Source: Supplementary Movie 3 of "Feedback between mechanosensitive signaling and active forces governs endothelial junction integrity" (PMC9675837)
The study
The authors combine a chemo-mechanical computer model with live imaging of cultured human umbilical vein endothelial cells (HUVECs) to study how contractility, actin polymerization and VE-cadherin adhesion affect junctions between cells.

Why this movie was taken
It belongs to the part comparing borders between two cells with vertices, the points where several cells meet. HUVECs expressing GFP-tagged VE-cadherin (green, a cell-cell adhesion protein) were grown as a monolayer on a thin collagen gel (about 60 µm); no drug treatment is stated for this movie. Single panel, live confocal imaging with a 63x oil objective at 37 °C and 5% CO2. For this type of experiment the methods describe maximum-intensity projections of image stacks and a frame every 10 min for 3 h; the printed clock here runs from 0 to 2 h 7 min 56 s over 20 frames, averaging about 6.7 min per frame. Scale bar 20 µm.

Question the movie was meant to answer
How do VE-cadherin-marked cell-cell contacts behave over time at a multi-cell vertex and along the adjoining two-cell borders?

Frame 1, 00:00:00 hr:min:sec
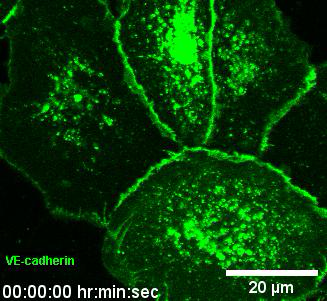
These endothelial cells hold together through VE-cadherin, whose extracellular domains bind their counterparts on the neighbouring cell while its tail connects through catenins to actin. In other endothelial work, actomyosin pulls on these complexes, branched actin pushes membranes back together, and VE-cadherin is continually endocytosed and replaced, so a stable border is a balance of forces and turnover. Where several cells meet, pulls from several directions converge, and the movie asks whether adhesion there behaves differently from adhesion along two-cell borders.

At the start, the layer is joined but not uniformly sealed. A wedge-shaped cell sits between two neighbours and narrows onto the domed cell below, creating two vertices only a few micrometres apart. VE-cadherin is nearly continuous along the two-cell borders, with broader, ragged stretches that probably mark overlapping membranes. Yet both flanking borders fade just short of the domed cell's border, as does the one farther right, suggesting sparse adhesion or small openings at the vertices; the reporter alone cannot distinguish these. Abundant internal puncta and a very bright mass in the wedge cell are probably secretory and endocytic pools, enlarged by overexpression. Dark areas beyond the outer edges could be bare gel or cells expressing little reporter.

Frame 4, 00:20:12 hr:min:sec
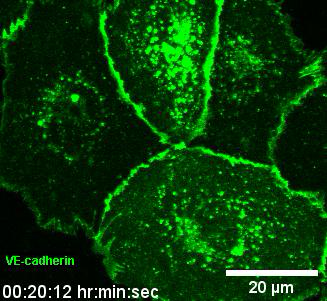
The cells are redistributing adhesion fastest where several of them meet, while the two-cell borders bend and shift without breaking. The wedge cell's short contact with the domed cell shrinks, bringing its two vertices closer together, and VE-cadherin ends up concentrated there in a compact patch. By 13 minutes the domed cell's once-continuous border has a weak point beside this contact, which is only thinly bridged at 20 minutes, so adhesion is being gained and lost within a few micrometres.

The vertex farther right does the opposite: its fading border now reaches the domed cell, whose edge kinks there, probably because the new connection transmits pull.

Higher up, the wedge cell widens and its bright internal mass breaks into clusters, perhaps as the cell flattens. Its right border thickens, which could mean membrane overlap or VE-cadherin clustering. Serrated and comb-like VE-cadherin at the two outlying contacts resembles the actin-pulled junctions known from other endothelial work, though actin is not labelled here.

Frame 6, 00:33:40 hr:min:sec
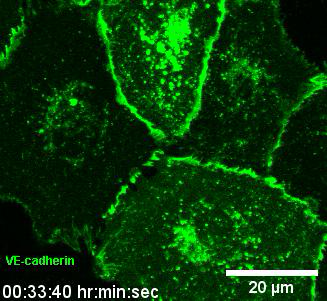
The domed cell is losing its VE-cadherin links to the wedge and left-hand cells, and the central vertex comes apart. Failure is stepwise: by about 27 minutes the domed cell's border with its left neighbour has broken into short VE-cadherin segments, with small dark holes beside them, while the compact patch still holds. By 33 minutes that patch is gone and the domed cell's apex lies roughly 3 µm from the wedge tip. Most of the strip between them is about as bright as the side cells and several times brighter than bare gel, so thin membrane probably still covers it and adhesion has been lost ahead of contact. The clearest real hole, nearly as dark as the gel and about 2 µm across, lies instead on the domed cell's left border.

Slanted VE-cadherin remnants beside that hole are probably tethers under pull. Once some bonds fail, the remainder carry more load, which could explain the spread. The wedge cell's long borders stay continuous, so failure is local, but a two-cell border next to a vertex can evidently break too.

At the right-hand vertex, VE-cadherin gathers into a patch, yet the joining border fades just short again and the domed cell's kink smooths, suggesting that connection was transient.

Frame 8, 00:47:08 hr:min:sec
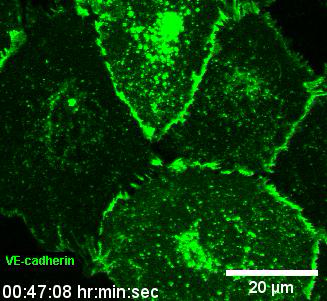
The wedge cell is drawing its lower end in, and the space it leaves begins to open. Its right border first pulls up and inward by 40 minutes, trailing fine VE-cadherin threads that are probably retraction fibres. The strip beneath is then still about as bright as the side cells, so they may have spread under the wedge, which resembles the start of a neighbour exchange, but no VE-cadherin border joins those two cells. By 47 minutes the wedge's right border and the left one nearly meet at a pointed tip, about 5 µm from the domed cell, and a dark patch of roughly 10 µm² has appeared below it. Only its darkest spots approach bare gel, so the covering membrane is probably thinning or parting rather than closing the space.

Adhesion is now failing along the domed cell's right-hand border too. It was continuous, and joined at the right vertex, at 40 minutes, but is in segments at 47, with the patch at that vertex gone and a gap there. Meanwhile VE-cadherin rejoins the lower part of its left border, while only slanted remnants persist near the apex. Junctions are thus lost and rebuilt along the same cell within minutes, fitting local fluctuations in pull and adhesion better than one spreading tear.

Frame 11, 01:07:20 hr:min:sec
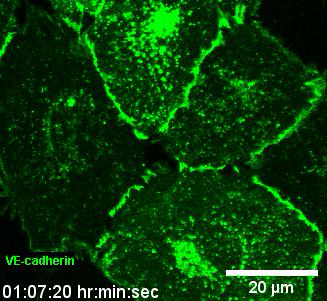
The central vertex fails again rather than resealing, so the neighbour exchange I suggested does not complete. At 53 minutes the wedge cell's two borders do join at its tip, where VE-cadherin rings a dark spot roughly 1.5 µm across, probably a small opening or membrane fold, while a small dark slit persists below it. By 60 minutes the ring has broken and the border ends have separated by about 3 µm. The VE-cadherin patch on the left of the domed cell's apex has thinned to short strands, and a diagonal opening of about 17 µm² now lies between the cells, as dark as the gel outside the layer; it persists at 67 minutes. This is the first large opening at the vertex with no detectable cell signal in it, so membrane contact has followed adhesion in failing.

The right-hand vertex cycles too: its three borders meet at 53 minutes, then part, with a wider break by 67. Such brief contacts suggest that membranes can touch, but new adhesion is too weak to hold against pulls from several directions.

Along the domed cell's left border, a hole opens lower down by 53 minutes while slanted upper remnants later merge into a longer segment. The wedge cell's flanks bend yet stay largely continuous, so two-cell contacts differ in strength.

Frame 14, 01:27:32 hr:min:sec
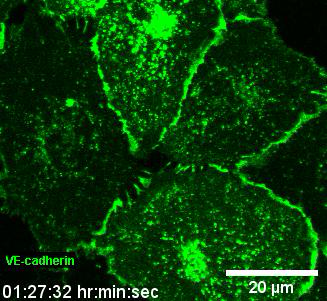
The central opening peaks, is briefly covered and then partly reopens, as the cells reclaim space faster than they rebuild adhesion. By 74 minutes it has rounded into a hole about 8 µm across, as dark as the bare gel, with the domed cell's adjoining borders in pieces. By 81 minutes dim cell signal covers most of it, leaving two dark pockets of 3 to 4 µm² and no VE-cadherin line across. Thin lamellipodia probably spread in from the rim, though actin is not labelled. The cover does not last: by 87 minutes a single hole of about 11 µm², near the gel in darkness, is back below the wedge.

The domed cell's apex stays weakly attached through comb-like VE-cadherin on its left border and, by 87 minutes, short spikes on its right, both suggesting pull across the contacts. Lower on the left side, VE-cadherin has rejoined into a solid line.

The right-hand vertex recovers, with its three borders meeting by 87 minutes. At the wedge cell's upper end, the right side gains a linear branch where comb-like contacts stood, while a gap opens on the left. The wedge's flanks straighten and mostly persist, but the right one thins and breaks near the tip, so two-cell borders also weaken beside a failing vertex.

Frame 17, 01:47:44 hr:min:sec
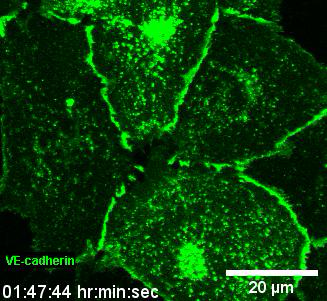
The cells rebuild adhesion along their two-cell borders while the central vertex stays unsealed. By 94 minutes the comb-like VE-cadherin on the domed cell's left border has consolidated toward a line, and the weakened lower end of the wedge's right border is whole again. Yet the central opening regrows to several micrometres, and at 101 minutes it separates both border ends at the domed cell's apex.

By 107 minutes dim cell signal fills much of that opening, apparently advancing from the domed cell, probably as a lamellipodium. Adhesion does not follow: the upper left border breaks into short pieces again, and VE-cadherin on the right stays patchy. This repeats the earlier pattern of membrane covering the hole before junctions can mature there.

The right-hand vertex has now stayed joined or nearly so for about 20 minutes, so my earlier view that its contacts are too weak to hold was too general. Near the wedge's upper left, spiky contacts have become a linear border, perhaps because pull across them eased.

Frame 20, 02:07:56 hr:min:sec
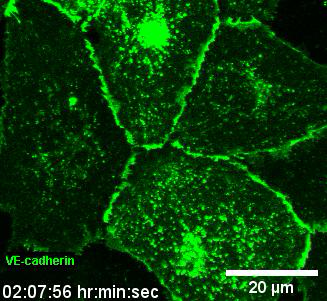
The cells finally turn contact into adhesion at the central opening, re-forming the wedge-to-domed-cell junction lost about 90 minutes earlier. At 114 minutes the opening has mostly filled, and VE-cadherin extends from the wedge's left border along its lower edge. By 121 minutes the fragments on both sides of the domed cell's apex have merged into longer lines, but the lower-edge line has not lasted: only faint spots span the shared contact, and a pinhole about 1.5 µm wide sits at the left corner. The shared contact comes last, as a VE-cadherin line about 6 µm long at 128 minutes. In other HUVEC work, protrusions overlap the neighbouring membrane, VE-cadherin plaques form there and later join the border [PMC5738342]; a similar sequence is likely here, perhaps helped by reduced pull.

This restores two separate vertices and the original neighbours, so the opening was a reversible rupture. The left pinhole has closed, yet both corners still have narrow VE-cadherin gaps, the right one clearer, so sealing remains least complete where three cells meet.

Elsewhere, small gaps at the wedge's upper-left vertex give way to a hole nearly 3 µm wide by 128 minutes, while the wedge's long flanks hold. Borders can also break, as earlier frames showed, but vertices open and reseal more often.

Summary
Endothelial cells stay joined while VE-cadherin adhesion, supported by new membrane contact, keeps pace with pull and turnover; actin and force are not labelled, so their roles here are inferred. At 0 min the wedge cell touches the domed cell across a short contact between two vertices, with adhesion already sparse at the corners. That contact shrinks by 20 min and loses its VE-cadherin by 33 min as the domed cell's left border fragments, but cell signal still covers most of the strip until a dark patch appears at 47 min. The wedge's borders briefly join at its tip at 53 min; by 60 min a real opening of about 17 µm² lies there, as dark as bare gel, and it reaches about 8 µm across at 74 min. Cell signal covers most of it at 81 min, it reopens from 87 to 101 min, and fills again from 107 min. A VE-cadherin line restores the wedge-to-domed-cell contact by 128 min, with small VE-cadherin gaps left at both corners. The vertex farther right cycles too, but stays joined or nearly so from 87 min. The wedge's long flanks bend, yet mostly persist throughout.

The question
The movie answers partly. VE-cadherin contacts at the central vertex are lost, briefly regained and finally rebuilt, while the adjoining two-cell borders behave unequally. In frames sampled across the movie, gaps along the wedge's flanks are under 1 µm, and the domed cell's border with the cell farther right stays almost unbroken. The domed cell's two borders beside the opening instead break into pieces with gaps of 1 to 2 µm (47, 67 and 87 min) and recover by 128 min. Vertices are therefore the more frequent sites of opening and resealing, but two-cell borders next to a failing vertex also fail. Another vertex filmed in the same study also opens more than once. This movie follows a few vertices in one field, and cannot show whether higher pull, weaker adhesion or less actin-driven protrusion makes them vulnerable. Small gaps may also be low reporter rather than holes.

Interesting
1. Adhesion and membrane cover come apart in both directions. VE-cadherin is lost at 33 min while cell signal still fills the strip, and cell signal returns at 81 and 107 min before a VE-cadherin line forms. In other HUVEC work, Arp2/3-driven protrusions overlap the neighbour first and VE-cadherin plaques follow [PMC5738342]. I am moderately confident of the order here. Co-imaging a membrane dye and LifeAct, with Arp2/3 inhibition, would test it.

2. Reporter brightness does not predict which borders hold. The wedge's flanks persist beside a very bright internal pool, but the domed cell is also bright and its borders fragment next to the opening while its border with the dim cell farther right persists. Distance from the failing vertex, geometry or tension may matter more. My confidence is low. Tagging endogenous VE-cadherin, or mixing high- and low-expressing cells, would separate these.

3. The wedge's bright internal mass is elongated at 0 min, has broken up by 20 min, before the rupture, and is compact and round from about 87 min. The domed cell's cluster also shrinks and partly recovers, so a shared change in the cells, or in focus, is possible. It could be Golgi or recycling endosomes reorganising, perhaps supplying junctions. I am sure of the shape change, but not its identity or role. Golgi and Rab11 markers, with photoconvertible VE-cadherin to track delivery, would test this.

